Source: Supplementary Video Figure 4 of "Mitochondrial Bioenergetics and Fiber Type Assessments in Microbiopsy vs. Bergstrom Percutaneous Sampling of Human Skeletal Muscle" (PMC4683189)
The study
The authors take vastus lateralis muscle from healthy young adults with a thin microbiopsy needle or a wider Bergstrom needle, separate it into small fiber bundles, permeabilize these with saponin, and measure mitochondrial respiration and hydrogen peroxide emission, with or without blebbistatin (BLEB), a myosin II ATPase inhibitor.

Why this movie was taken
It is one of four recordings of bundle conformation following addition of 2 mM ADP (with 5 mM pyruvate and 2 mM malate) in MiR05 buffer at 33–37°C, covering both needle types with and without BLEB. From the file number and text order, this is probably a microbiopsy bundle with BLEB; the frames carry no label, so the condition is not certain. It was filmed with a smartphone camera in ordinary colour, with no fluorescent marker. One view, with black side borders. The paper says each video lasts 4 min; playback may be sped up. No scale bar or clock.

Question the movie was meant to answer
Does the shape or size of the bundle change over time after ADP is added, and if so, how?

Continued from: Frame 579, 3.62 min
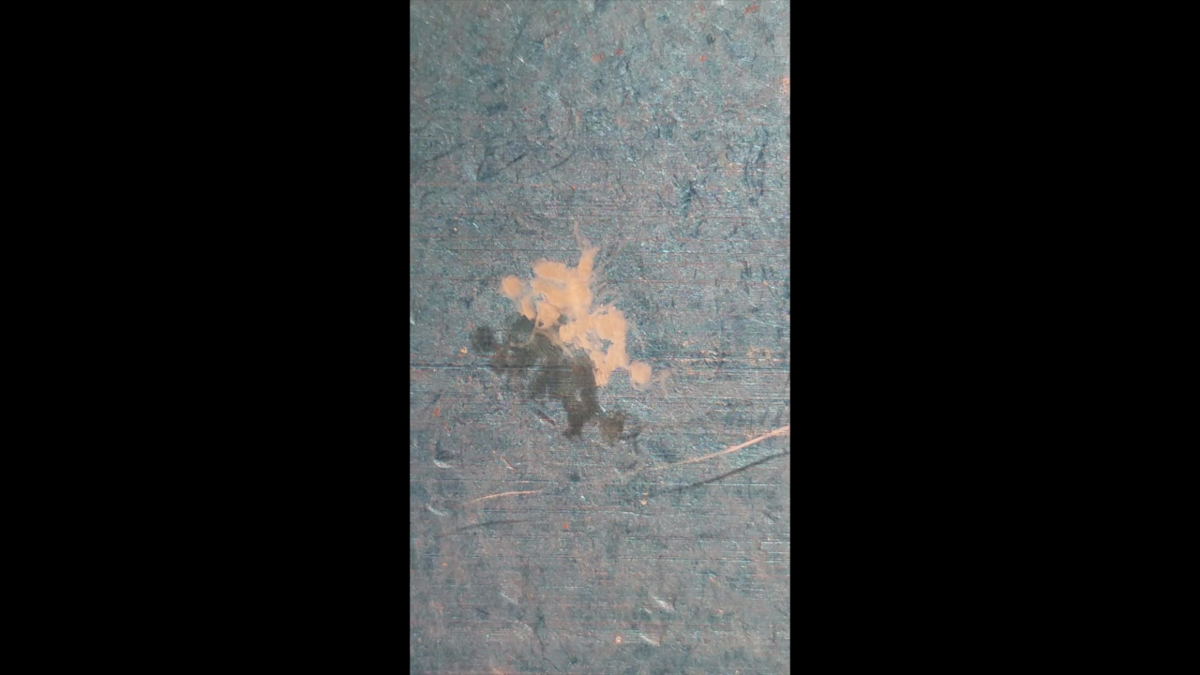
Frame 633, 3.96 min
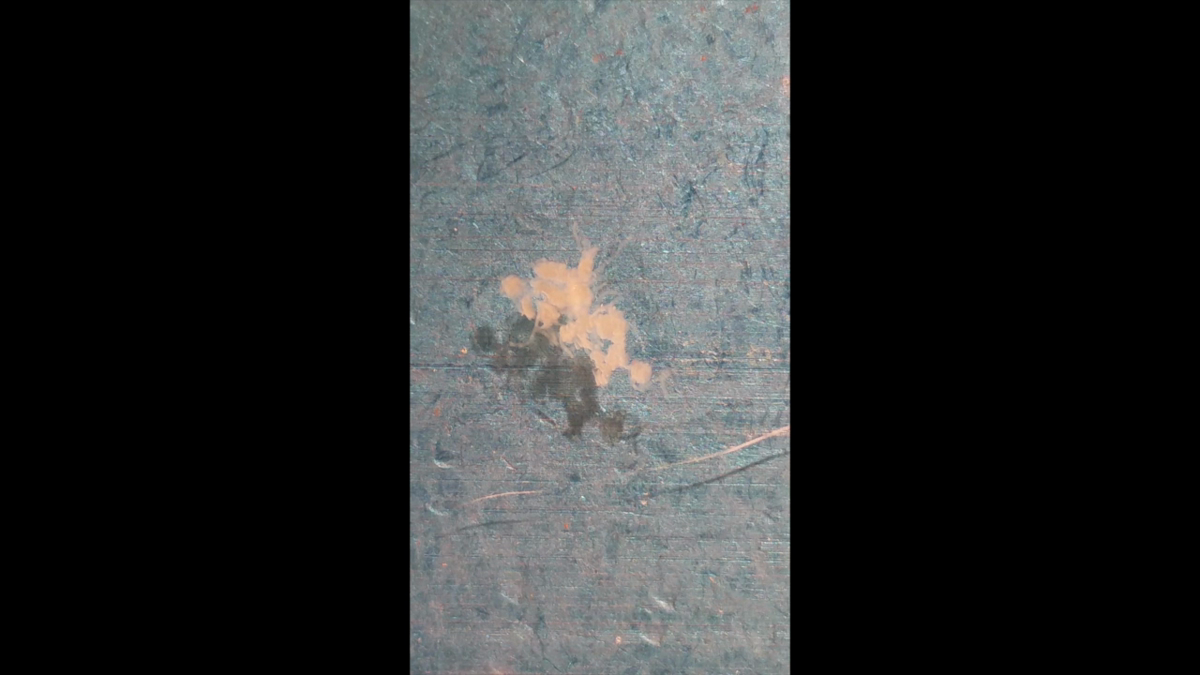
The bundle ends the recording at the size it reached by about 2.6 min, so its plateau has lasted about 80 seconds. The upright lobe, end knob, side tuft, central gap and overall length stay almost the same over these last 20 seconds, and any further lean of the upright lobe's fine tip fiber is only a few degrees, close to noise.

For the movie's question, this bundle rearranges abruptly when the drop lands, then compacts slowly until about 2.5 min, losing roughly a tenth of its projected area from its largest extent at about 0.5 min while its length falls only a few percent, and finally stays open and lobed. That fits blebbistatin keeping most myosin weakly bound. ADP also slows cross-bridge detachment and cycling in permeabilized heart strips (PMC9737397), and in this apparently unstirred bath, oxygen shortage inside thick lobes could limit mitochondrial ATP. Only a matched bundle without blebbistatin could assign the small response to the drug, and only respirometry could show how fast the mitochondria are working.

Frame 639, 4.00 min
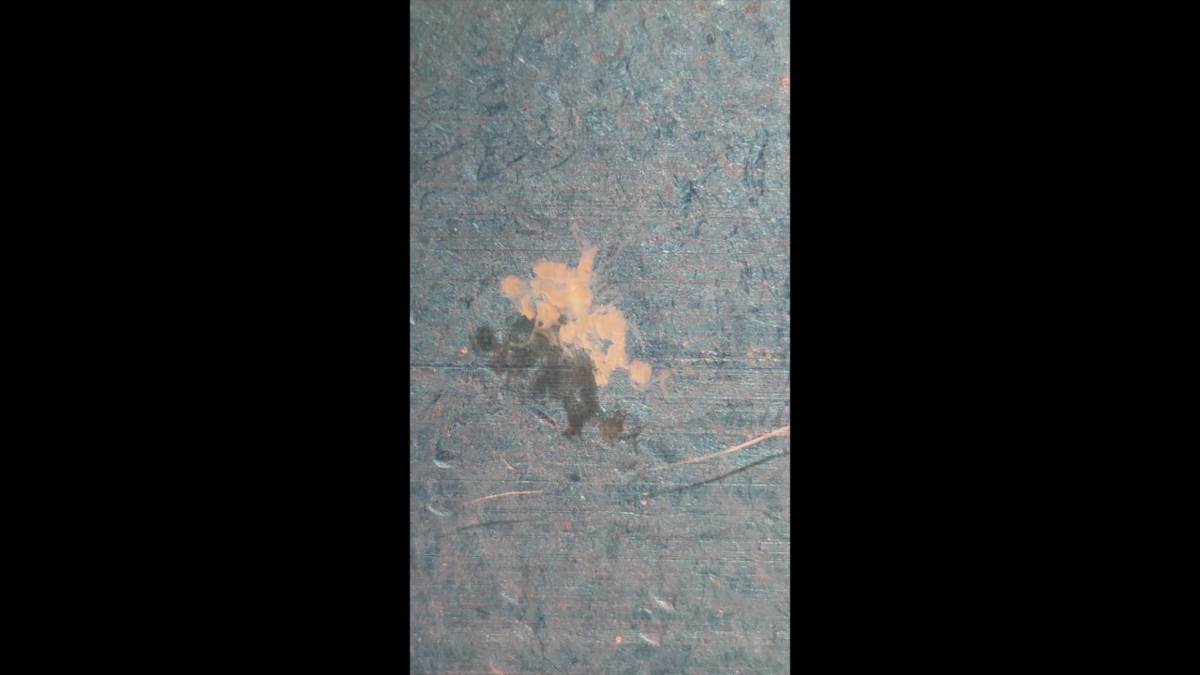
The bundle does not visibly change over these last two seconds or so. The upright lobe and its fine tip fiber, the end knob, the side tuft and the central gap keep their form and position, the bundle's shadow matches, and the distant strands stay in place. The myofibrils therefore show no late twitch or release of tension, and the plateau that began at about 2.6 min lasts to the end of the recording.

So short a step adds nothing to the choice between blebbistatin-inhibited myosin, low calcium and phosphate in the buffer, and cross-bridges holding a fixed length. The stable outline also cannot exclude small internal changes, such as some sarcomeres shortening while others stretch, which would need sarcomere-length measurements to detect. Mitochondria may still be phosphorylating ADP, unseen here.

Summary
Saponin lets the bath reach the myofibrils and mitochondria. Pyruvate and malate supply electrons to the respiratory chain, and ADP lets the mitochondria make ATP, which myosin could use to pull on actin unless blebbistatin blocks it.

At 0.00 min the bundle is open, with feathery loops at its edges. A drop, probably carrying the ADP, merges with the bath at about 0.09 min, and flow likely causes the abrupt rearrangement that follows. Lobes then swing and round without the bundle becoming smaller until about 0.5 min. From there it compacts slowly: the upright lobe shortens, the side tuft draws up and the end knob shrinks. Weak cross-bridge cycling, elastic recoil or passive folding could explain this. The loss fades by about 2.6 min and the bundle then holds its size to 4.00 min.

Loose fibers keep moving while the mass compacts. The upright lobe's fine fiber swings from strongly outward at about 1.1 min to vertical at about 1.55 min, then leans back toward the side tuft to about 40 degrees by 2.7 min. The shadow of the strand beside the end knob becomes hooked between about 1.9 and 2.7 min. Respiration and ATP production are never visible.

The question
The bundle changes shape early and becomes slightly smaller. From its largest extent after the drop, at about 0.5 min, its projected area falls by roughly a tenth, about half of this after 1.6 min, and is flat after about 2.6 min. End-to-end length falls only about 2% from 0.54 min, or about 4% from the starting view. I see no clear whole-bundle contraction.

The paper's other three recordings, also unlabelled, give a scale. Over a similar span one bundle loses about a third of its projected area and draws in its long strands, one loses about a sixth, and one spreads by roughly 10 to 20%. The present bundle's loss is smaller than in either shrinking bundle, but it does not spread like the third. That would suit a blebbistatin bundle with a small residual response, yet the bundles differ in shape and size, the drop disturbs them and their treatments are not marked, so the stability cannot be assigned to blebbistatin from the movies alone.

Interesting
First, the feathery edges become smooth knobs that never reopen. Fibers may have shortened irreversibly at damaged ends, or folded lobes may have stuck together. The rounding is clear; its cause is uncertain. Sarcomere length, measured before and after ADP-free and ADP-containing drops, with and without blebbistatin, would separate these.

Second, the fine fiber at the upright lobe swings out, back and over again, a reversal that steady shortening does not predict. Thin fibers may respond to currents too weak to move thick lobes, or may be turned by their slowly compacting base. I am fairly sure of the movement, but unsure of its cause. Tracer beads would reveal flow, and tethered single fibers could be tested for force.

Third, the compaction is uneven and staggered: the side tuft and upright lobe tighten mainly before about 1.9 min, while the end knob shrinks again after 2.0 min. This might reflect damage, fiber type or uneven access to ADP, oxygen or blebbistatin. I am moderately sure of the unevenness, while the causes are guesses. Fiber typing, fluorescent dextran entry and local oxygen measurements in the same bundles could test them.

